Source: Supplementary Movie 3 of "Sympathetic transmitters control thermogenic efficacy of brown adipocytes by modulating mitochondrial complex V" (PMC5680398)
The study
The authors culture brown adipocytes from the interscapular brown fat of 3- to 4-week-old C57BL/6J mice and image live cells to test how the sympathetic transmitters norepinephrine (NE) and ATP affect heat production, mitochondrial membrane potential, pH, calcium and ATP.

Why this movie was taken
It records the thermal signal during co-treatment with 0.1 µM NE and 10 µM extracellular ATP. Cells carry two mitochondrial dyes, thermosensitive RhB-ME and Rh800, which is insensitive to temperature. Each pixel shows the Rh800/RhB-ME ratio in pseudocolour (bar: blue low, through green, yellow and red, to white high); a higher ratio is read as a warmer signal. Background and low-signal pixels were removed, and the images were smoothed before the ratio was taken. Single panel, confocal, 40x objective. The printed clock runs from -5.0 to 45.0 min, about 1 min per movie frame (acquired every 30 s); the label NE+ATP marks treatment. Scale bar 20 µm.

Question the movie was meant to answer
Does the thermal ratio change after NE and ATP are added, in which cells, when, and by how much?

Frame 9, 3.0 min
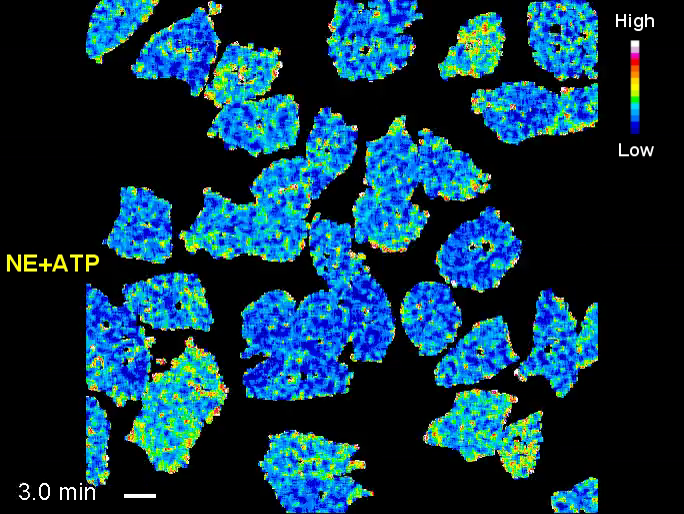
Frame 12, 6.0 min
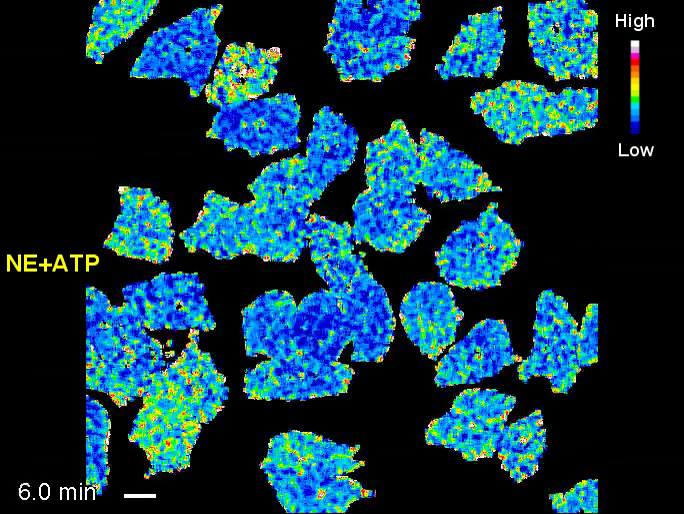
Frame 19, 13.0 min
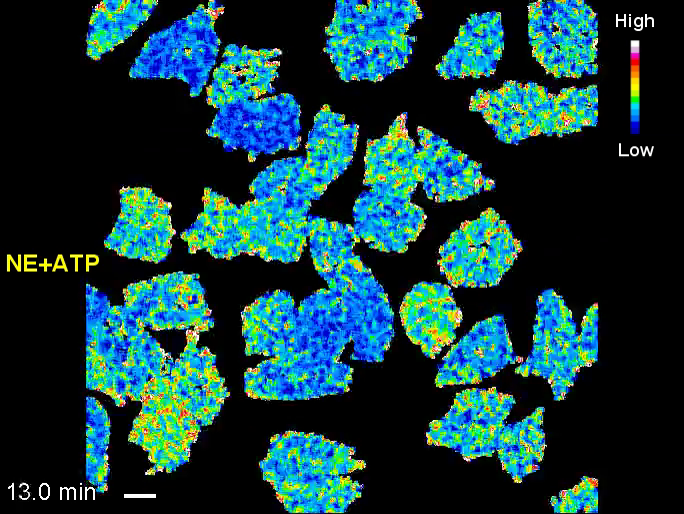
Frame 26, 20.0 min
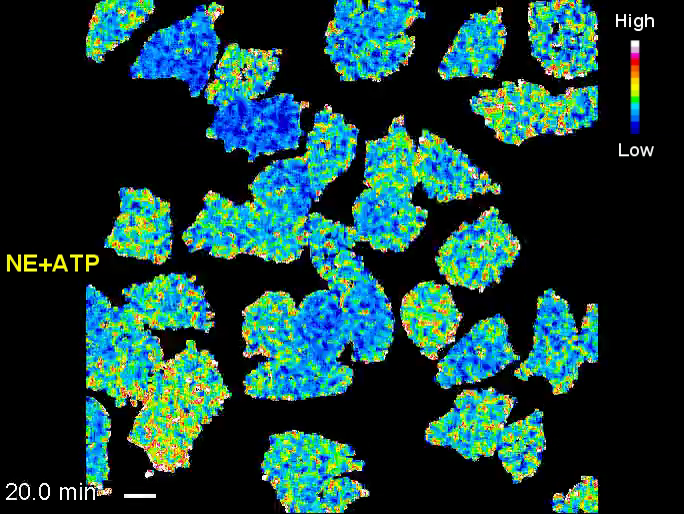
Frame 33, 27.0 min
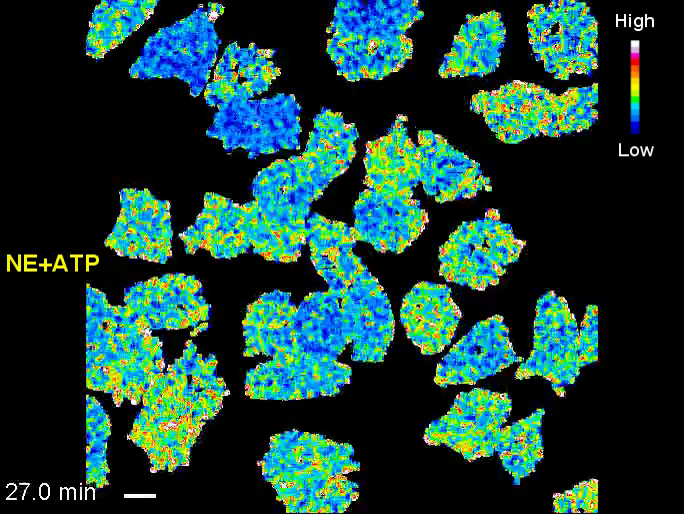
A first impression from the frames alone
Two shapes of 'thermal' response: spikes that relax while dye stays lost, and plateaus that hold. The small upper-left cell peaks by 6 min and falls by about 10 min. The trio cell peaks near 34 min and falls by 35 min, and the pair cell peaks at 42 to 44 min and eases by 45 min. In the first two, the notes show that the dye loss does not reverse. In the small cell the loss goes from about two-thirds RhB-ME and one-third Rh800 at 6 min to about 60% and half at the end. The ratio could thus relax as Rh800 catches up with faster RhB-ME, with no cooling. The lower-left and round cells keep a high ratio instead. Spike height may report depolarisation speed, while a plateau may contain more real heat; both readings are inference.

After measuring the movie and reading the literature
One dye dims first and may mimic heat
In two movies of brown fat cells, the temperature-sensitive dye dimmed before the reference dye in 39 of the 40 depolarising cells where timing could be measured, so short rises in the 'warm' ratio may come from unequal dye loss, although no experiment here separates that from real heat.

Brown adipocytes carried two charged dyes that gather in energised mitochondria. Rh800 divided by RhB-ME is read as warmth. That requires both dyes to follow potential equally. Whether unequal exit causes the spikes would need graded uncoupling at fixed temperature, which these movies lack; the cause therefore stays untested.

I checked the ratio movie against its raw channels (Movie 4). One of three named spikes behaves as described. In the small cell the ratio falls from 1.62 to 1.34 while RhB-ME is flat and Rh800 drops from 0.78 to 0.63; half-losses are at 3.4 and 5.4 min. The trio cell's fall at 35 min is a field-wide one-frame dip, and its later relaxation is mostly RhB-ME returning. The pair cell is still losing dye at the end. The lower-left and round cells do hold their ratios. Across 27 cells overshoot is continuous, so there are not two shapes.

What repeats is the order of loss. RhB-ME leads in 39 of 40 measurable cells: 16 of 16 with NE+ATP and 23 of 24 with NE. Simulated cells without lag give about 0.1-0.2 min, against 2.3 and 1.9 observed. Raw NE-only ratios lose over half their rise in 19 of 24 cells, but the paper's own ratio movie relaxes much less.

Several results count against a lag as the whole story. Nine of 25 depolarising NE+ATP cells gave no measurable lag, and 10 of 25 kept Rh800 near or above baseline while RhB-ME fell. Only 1 of 25 lost over half its rise. A lag adds modestly to a flexible instantaneous relation (0.50 to 0.61 in NE, 0.82 to 0.86 in NE+ATP). Cells gaining dye show no mirrored dip. Real heat would also dim RhB-ME first.

Size argues against heat alone. At the authors' 3.5% per K, plateaus imply 15-18 K, whereas another sensor gave 1.25 C after NE. CCCP also produces a sustained mean rise. Movie-derived heights are inflated by display limits, so these are rough figures.

Figures 1-4, S3, S5 and S6 were opened. They show ratio and Rh800, never RhB-ME alone, and no kinetic control. The nearest paper (PMC9449420) invokes faster exit for TMRM but calls RhB-ME and Rh800 matched. What is new is a counted order of loss for that pair, in two fields; the mechanism remains inference.

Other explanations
1. Real heat pulse preceding the fall in potential: about 15%. FOR: RhB-ME dims on warming, so it would also lead. AGAINST: implied size is 9 K or more; in the small cell the ratio falls exactly as Rh800 falls. Not excluded by any control.

2. Partial repolarisation with RhB-ME re-entry: best for the trio relaxation (about 60% for that 1 cell). FOR: r 0.19 to 0.25 with g little changed. Cooling would also brighten RhB-ME.

3. Non-linear but instantaneous relation between dyes (unequal binding, background, bleaching): about 20% as the main cause, and the likeliest cause of the plateaus. FOR: it explains 0.50 (NE) and 0.82 (NE+ATP) of held-out ratio variance without any lag. AGAINST: adding lag improves both (0.61, 0.86), and it cannot give time hysteresis.

4. Plateaus contain more real heat (first reader): untested, about 10% as their main cause. FOR: lag does not explain a held q. AGAINST: needs 15-18 K; loss depth does not predict end ratio (rho -0.22, p 0.27, n=27); the CCCP mean also rises and stays up, so a plateau does not tell heat from depolarisation.

5. Display black level and noise: about 5% for the order of loss, but a serious error on heights. Movie-derived q reaches 2.5 while plotted traces stay near or below 2.0.

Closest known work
Nearest: PMC9449420 (opened; same group, 2022). It assigns about 23% extra TMRM/Rh800 sensitivity to faster TMRM diffusion under depolarisation. Same: unequal dye exit can add to the ratio. Differs: it says RhB-ME and Rh800 match in molecular weight, and so calls the RhB-ME version more accurate. Left as new: a per-cell count of timing for the RhB-ME/Rh800 pair (39 of 40) with a null test.

PMC5719795 (opened): the method; assumes the ratio cancels potential; 3.5% per K at 33 C. Its supplements were not read.

PMC13090137 (opened at passages): argues another dye, Mito Thermo Yellow, is potential-dependent and too slow for heat. Same general critique, different dye and design.

PMC5635136 (opened at passages): 1.25 C after NE in brown adipocytes by a polymer sensor.

PMC10627182 (opened at passages): TMRM and MitoView 633 show similar FCCP kinetics; the kind of control needed, other dyes.

PMC6117307, PMC5784886, PMC10712956: search results only, not opened.

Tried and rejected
Two discrete classes: rejected (continuous overshoot, 27 cells). Spike height reports loss speed: not supported, peak vs speed rho 0.35, p 0.07; only overshoot tracks speed (rho 0.72), and both use red, so that is not independent. One mechanism for all three spikes: rejected; supported in 1 of 3. Mirror dips in gaining cells: not found; early q is near 1, save one dim cell at 0.78. My earlier 'doubling' of explained variance by lag (0.25 to 0.55) was against a linear model; against a flexible one it is 0.50 to 0.61. Noise or linear drift as source of the lag: rejected by simulation. Full return to baseline in NE: raw 19 of 24 lose over half, but decoded Movie 1 shows far less, so the amount depends on background and colour decoding. Drift and masking: rejected. Automatic small-cell region was fragmentary; hand-drawn used.

